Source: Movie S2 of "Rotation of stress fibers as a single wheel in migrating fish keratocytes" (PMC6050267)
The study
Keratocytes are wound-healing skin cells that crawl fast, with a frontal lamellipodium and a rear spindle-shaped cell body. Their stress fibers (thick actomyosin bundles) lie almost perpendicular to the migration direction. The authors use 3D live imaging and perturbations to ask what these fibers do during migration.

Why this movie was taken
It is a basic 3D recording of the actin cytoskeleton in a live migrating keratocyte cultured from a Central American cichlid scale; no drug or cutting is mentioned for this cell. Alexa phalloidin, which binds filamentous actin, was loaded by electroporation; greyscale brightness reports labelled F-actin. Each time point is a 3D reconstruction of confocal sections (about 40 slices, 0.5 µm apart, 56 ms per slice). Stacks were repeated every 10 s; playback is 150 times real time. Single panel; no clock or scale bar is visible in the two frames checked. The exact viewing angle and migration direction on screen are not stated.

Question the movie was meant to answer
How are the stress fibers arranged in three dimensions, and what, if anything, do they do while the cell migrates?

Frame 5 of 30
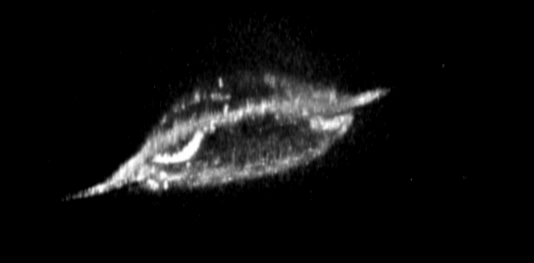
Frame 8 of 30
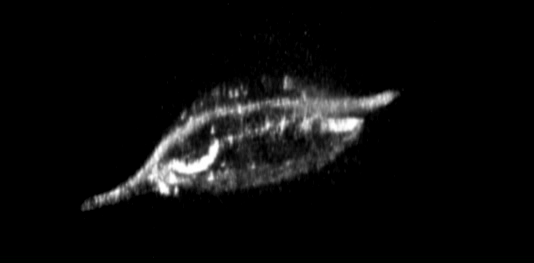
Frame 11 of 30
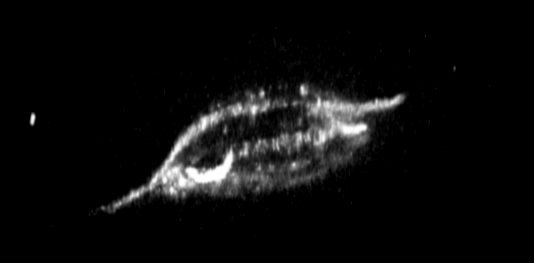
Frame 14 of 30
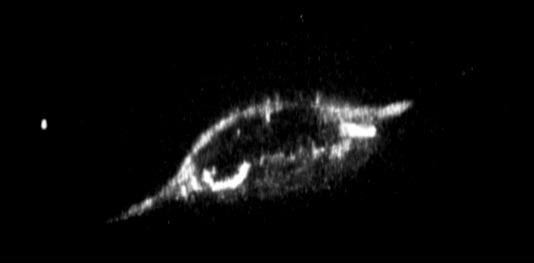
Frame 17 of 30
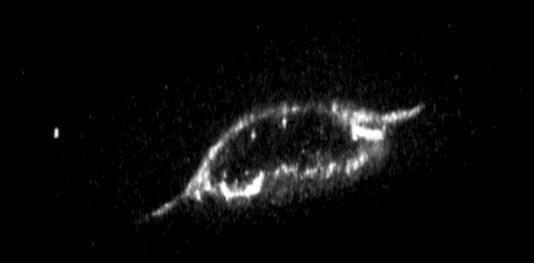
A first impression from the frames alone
The fiber turns unevenly: one end crosses the body while the other stays near the rear. The frames show the curved bundle starting against the rear band and ending at the front border. The opposite bundle stays close to the rear band and the root of its extension throughout. By eye, the line joining the two bundles rotates by well over 20 degrees in projection, while the line joining the cell's tips rotates by only about 10. This qualifies the notes, which say both ends largely kept their places. A rigid roll about the spindle axis would carry both ends equally. Inference: the body may roll more on one flank than the other, or the fiber may lie on a cone or helix. Either could steer the cell or twist its actin shell.

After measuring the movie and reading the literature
Fiber rolls across; one bright bundle stays behind
In one crawling fish cell, an actin fiber that seems to turn at only one end actually rolls forward on both flanks, and the bright "end that stays back" is a bundle from which the fiber has visibly separated by mid-movie.

The decisive test, tracing this fiber in raw 3D stacks through the pole, could not be run, and the link to steering is untested. What follows is one cell.

A fish keratocyte crawls with a spindle-shaped body wrapped in stress fibers that roll like a wheel. The first reader saw one bright end of a leading fiber cross the body while the other stayed near the rear, and inferred uneven rolling.

The skew is real in the pixels. The line joining the two bright bundles turns about 26°, the tips about 7.5°, the body axis about 5°. The left bundle moves about 35 px toward the front; the right one does not advance.

But the line joins two different things. The beaded fiber itself crosses at 7 of 7 positions across the body. Its right part, the supposed laggard, arrives first, and this held in 99 of 100 runs with the hand-placed poles jittered. Near the right pole the signal doubles: a strand leaves the bright bundle at about frames 11-15 and reaches the front border by about frame 25, while the bundle stays.

Movie S3 cuts this same cell across the spindle. Over ten frames the fiber turns at about 29°/min at all three sections in one setting, but the answer depends on the chosen centre: Left is slower than Right in 6 of 12 settings, by at most 15%, and faster in the other six. A mild difference is not excluded; a stopped end is. In projection the fiber moves faster on the right half than on the left, opposite to the proposed lag; section size and view may cause this.

The paper compared left, center and right in twelve cells and found no significant difference. So the uneven-roll reading is not supported. Pole taper and whole-cell turning add to the skew, but a toy roll does not give the backward shift seen at the right pole. The steering idea is in print as an untested hypothesis in a 2025 review.

What remains is a possible unzipping of a rolling fiber from a bundle that stays at one pole. Fiber and bundle look continuous in frames 7-10, yet they may only overlap, and the pole is saturated. Blebbistatin-treated cells keep bright rear ends without rolling fibers (Fig. 4A), so a separate end structure is plausible. No other movie opened could test it.

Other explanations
(a) The viewer's right flank (S3 Left) rolls slower, as first proposed. For: the right bundle does not advance; S3 Left is slower in 6 of 12 settings, by up to 15%. Against: the right part of the fiber leads in 99 of 100 jittered runs; a stopped end would need far more than 15%. About 7%.
(b) Fixed conical or helical skew. For: S3 start angles (thresholds 18 and 25) about 24-30° at Right and Center, 4-7° at Left. Against: a fixed skew turning together does not leave one bundle behind. About 15% as a contributor.
(c) Pole taper. A toy rigid roll predicts about 15 px at 92% of width, 27-42 px at 15-25%. Lowers the expected motion but does not give the observed backward 10 px. Contributor only.
(d) Whole-cell turning and oblique view: body axis about 5°, tips about 7.5°, against about 26° for the chord. A minority share.
(e) The moving strand and the pole bundle were always separate and merely overlap in projection in frames 7-10. Not excluded; it also defeats the first reading.
(f) Saturation, gain, bleaching: saturation can blur the bundle's shape but does not move the separate strand.

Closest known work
PMC6050267 (source, opened): same cell; compares left, center and right rotation in 12 cells. Left as new: only the separation from a bundle that stays, seen in 1 cell.
PMC12582641 (2025 review, opened): proposes as a hypothesis (its Fig. 4) that stronger stress-fiber contraction on one side raises radius and/or angular velocity there and steers the cell. Same steering idea as the first reader; not tested there or here. It also reports ventral fibers thinning after detaching from the substrate at the posterior end; that is not separation from a dorsal or front pole bundle.
PMC4714978 (abstract only, from search): transverse arcs fuse laterally into thick bundles in other cells; fusion, not separation.
PMC7530145 (rear mechanics and turning): not in the open collection.

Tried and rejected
First box centre in S3 failed in the Center section; replaced by hull fits at three thresholds. Peak tracking by angle was contaminated in the Center section, so it was used only for the Left width change. Tip detection failed in frame 30. The specks drift in the view and were not trusted as a substrate reference. S6 was retried at low gain and remained unusable. Seven literature searches, not eight as first written, returned no report of a keratocyte fiber parting from a pole bundle; that is not proof of absence. The first version said S3 Left was not slower than Right in most settings; the count is 6 of 12, and this is corrected.

